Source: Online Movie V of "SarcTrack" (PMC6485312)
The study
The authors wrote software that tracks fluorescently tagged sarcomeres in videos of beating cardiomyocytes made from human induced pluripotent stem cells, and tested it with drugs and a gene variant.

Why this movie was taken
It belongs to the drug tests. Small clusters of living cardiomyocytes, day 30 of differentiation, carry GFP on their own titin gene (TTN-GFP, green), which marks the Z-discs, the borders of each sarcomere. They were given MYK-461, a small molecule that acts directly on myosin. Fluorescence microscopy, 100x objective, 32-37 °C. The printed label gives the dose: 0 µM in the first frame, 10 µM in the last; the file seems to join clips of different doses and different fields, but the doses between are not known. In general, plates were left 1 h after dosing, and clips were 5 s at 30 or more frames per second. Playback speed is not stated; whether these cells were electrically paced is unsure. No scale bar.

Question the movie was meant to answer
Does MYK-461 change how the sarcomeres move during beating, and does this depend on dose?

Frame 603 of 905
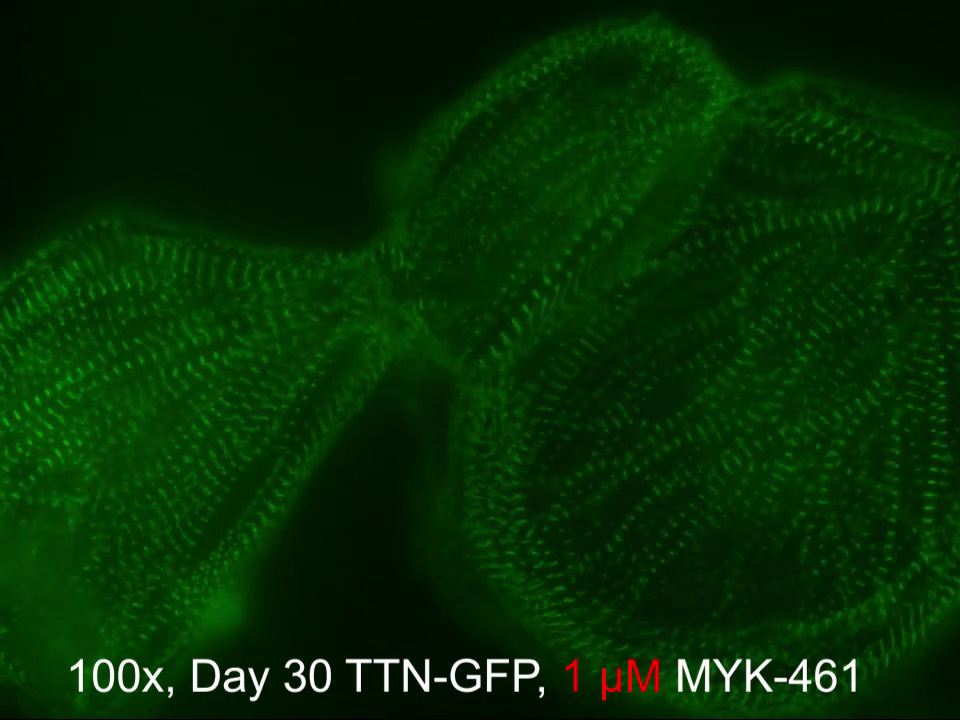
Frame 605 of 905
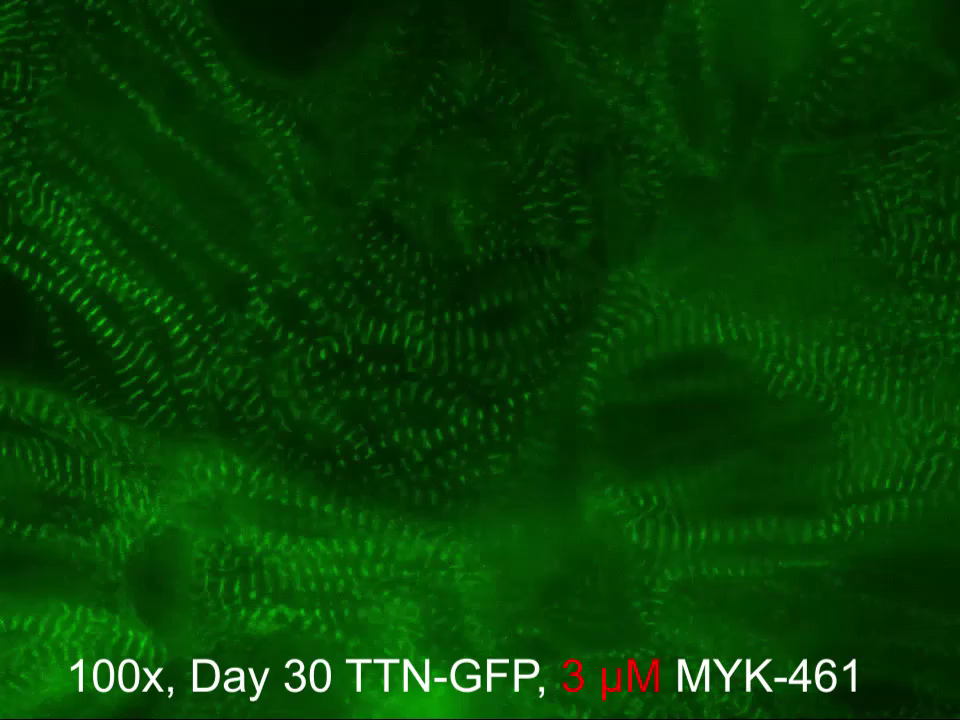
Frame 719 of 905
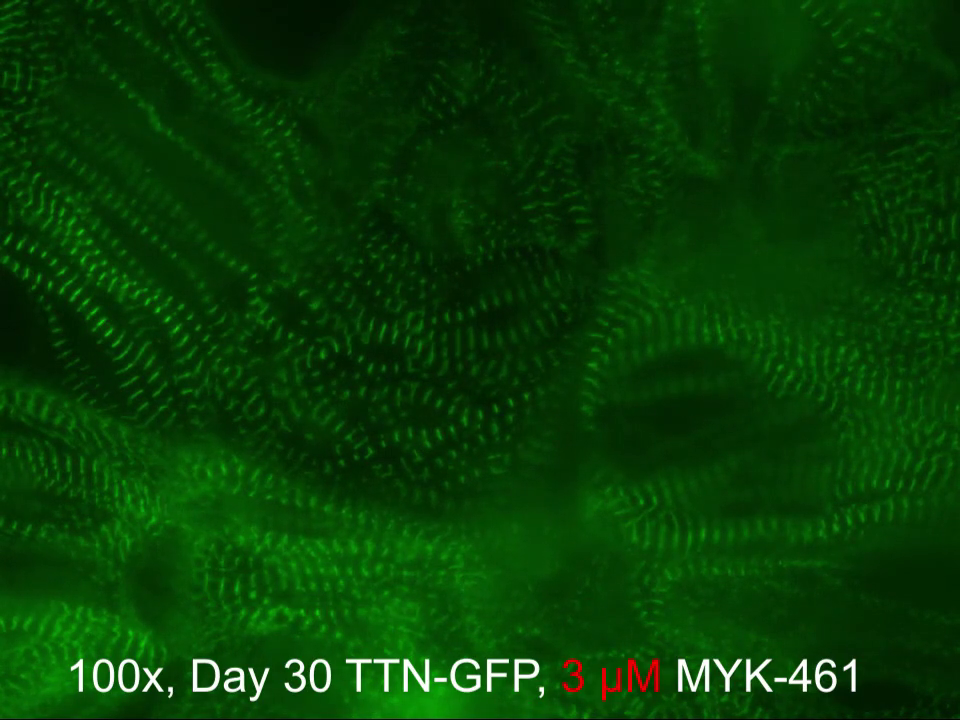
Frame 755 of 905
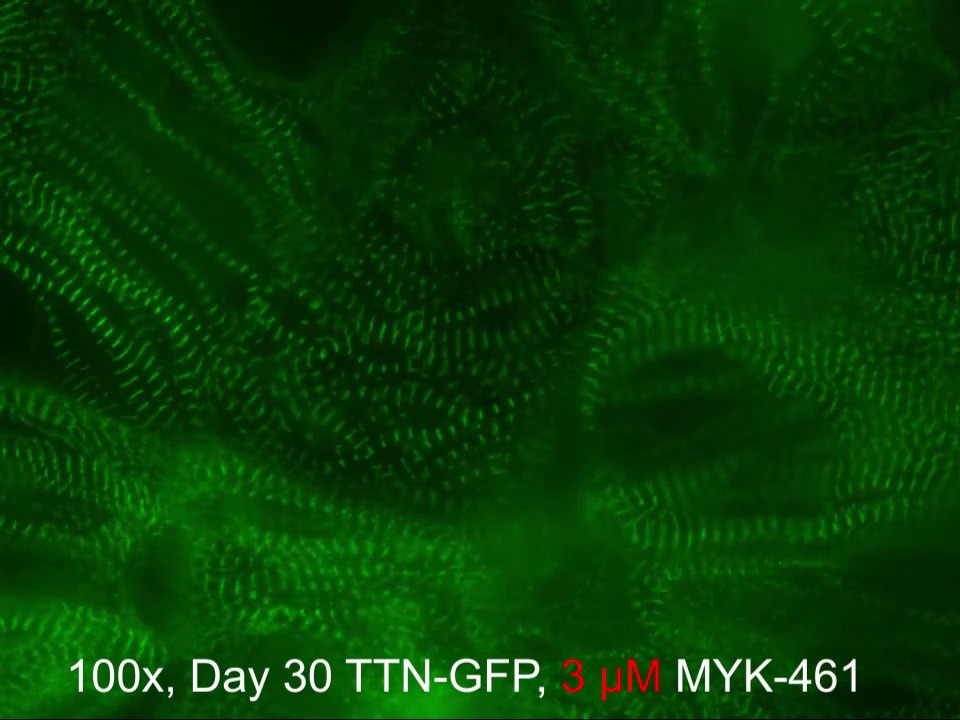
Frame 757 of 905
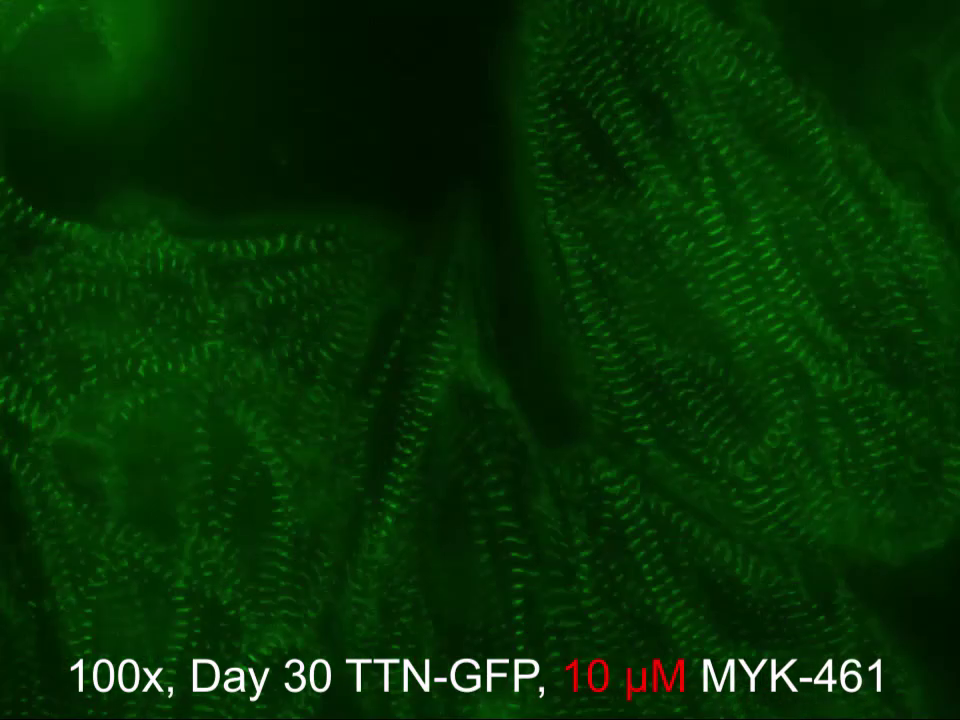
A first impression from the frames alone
One cell keeps most of the residual contraction at a dose that nearly stills its neighbours. Seen, as measured in the notes: in both twitches (peaks near 633 and 701) the bundles of this cell approach each other from both sides by about a tenth of a sarcomere, while most neighbouring Z-discs move only a few hundredths. Established: stem-cell-derived cardiomyocytes vary in maturity, chamber-like identity and myosin isoform. Inference: the cell could carry a less sensitive motor population, a larger calcium transient or less mechanical restraint. A field average would hide such cell-to-cell differences in drug response.

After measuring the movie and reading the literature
A drug-slowed heart cell contracts in one patch
In one field of heart cells nearly stilled by a myosin-blocking drug, one cell visibly squeezes more than its neighbours in both beats seen, but only in one patch whose sides are stretched, and whether the drug or the cell's own build causes this cannot be told.

What is missing comes first. This cell was never recorded without drug, and calcium, myosin type and force were not measured. Why it moves more cannot be decided here.

What is seen is solid, but small: one cell in one field, in 2 of 2 twitches. At 3 µM MYK-461 the lower part of the central cell draws together from both sides by about a tenth of a sarcomere. Flow and independent patch correlation agree, and quiet intervals give almost nothing. Video compression affects moving and still cells alike. Direct line tracking of Z-discs failed and does not count as support.

Displacement is not shortening, because it adds up along a fibre. Converted to strain, the shortening sits in one patch about 100 px wide, near 2%. In the same cell the flanks lengthen by 0.5 to 1%, and the half around the nucleus is nearly still. Four foci in the field pass threshold in both twitches; the central one holds 79% of their area, and three small ones lie elsewhere. The reader's observation stands, but it describes a zone in a cell rather than a whole cell.

The proposed causes, resistant motors or a larger calcium transient, would be expected to act throughout the cell. The quiet half speaks against them without excluding them. Uneven strength, layout and anchorage are the simpler account, inferred and not shown.

Is the unevenness due to drug? Uneven shortening is present in untreated, paced and activator-treated clips. However, the strongest tenth of tiles carries 59% of shortening at 3 µM and 68% at 1 µM, against 23-34% in six clips at 0 µM or without MYK-461. Scaling those six down and adding noise does not reach the higher values. This supports a drug effect, but with one field per dose, differing in confluence, it cannot be separated from layout. A wider test for stretch around foci gave positives in pure noise too, so stretch is claimed for this cell only.

The paper plots mean effects, scatter of fields and scatter of single sarcomeres in three cells at 1 µM, whose means are similar. It shows no map. The nearest work is tug-of-war between restrained sarcomeres and single-cell traction before and after mavacamten. What remains new is a single example.

The decisive test: map strain in the same cell before drug, through the doses and after washout. If the focus is there at baseline with the same share, layout explains it; if it appears or sharpens with dose, the drug does.

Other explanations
1. Myosin inhibition makes residual contraction more concentrated in space: about 20%. For: 2 of 2 beating fields at 1 and 3 µM exceed all 6 clips at 0 µM or without MYK-461, not explained by noise. Against: one field per dose, different confluence; 0.1 and 0.3 µM both 40% with no gradation between them; Fig 2H shows no visibly wider relative spread of single sarcomeres at 1 µM in three cells. 2. Cell with less sensitive motors or different maturity: about 10%. For: it holds 79% of the focus area. Against: half of the same cell is nearly still. Fig 2H: three cells at 1 µM have similar SarcTrack means. No stain. 3. Larger calcium transient: about 7%; the same objection, but uneven layout could hide a whole-cell cause. 4. Compression, drift or focus artefact: about 3%; two methods, two twitches and nulls agree. Lower restraint is included in the best explanation and cannot be separated from it.

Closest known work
Nearest: PMC13574337 (opened, passages; eLife): in reporter hiPSC-cardiomyocytes restrained by stiff gels, sarcomeres compete in a tug-of-war, some shortening while others overextend. Same: shortening and stretch together. Differs: no mavacamten in the passages returned; single-sarcomere scale and largely stochastic, while here a patch repeats in 2 of 2 beats. PMC11208611 CONTRAX (opened, passages): 24 single patterned cells before and after mavacamten by traction; describes heterogeneity of populations; no within-cell map in the passages read. PMC8523047 Sarc-Graph (opened, passages): sub-cellular sarcomere analysis, includes SarcTrack example movies; no drug dose series in passages read. PMC11221812 (not opened, search abstract only): two contractile phenotypes in ventricular iPSC-cardiomyocytes. Left as new: one example of a repeatable focus with stretched flanks in a strongly inhibited, nearly confluent field.

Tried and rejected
Whole-clip PCA of flow (drift and untextured areas dominated). Line tracking of Z-discs (lost peaks, not confirming). Patch correlation first failed on a library argument, rerun in a check. Some flow runs were cut by the time limit, redone in a check. Codec freezing as the cause. Reading the 10 µM concentration (50%) as biology: beat correlation 0.11, noise level. 'Scaling plus noise explains the concentration', which I held in my first draft: rejected at 1 and 3 µM. 'Stretched ring around each focus' as a general test: no specificity (12 of 12 in noise); it was positive in only 1 of 6 foci in the paced clip and 3 of 13 in one activator clip. Strain maps in three of five other-movie clips have low beat correlation (0.44-0.65), so their details are not used.

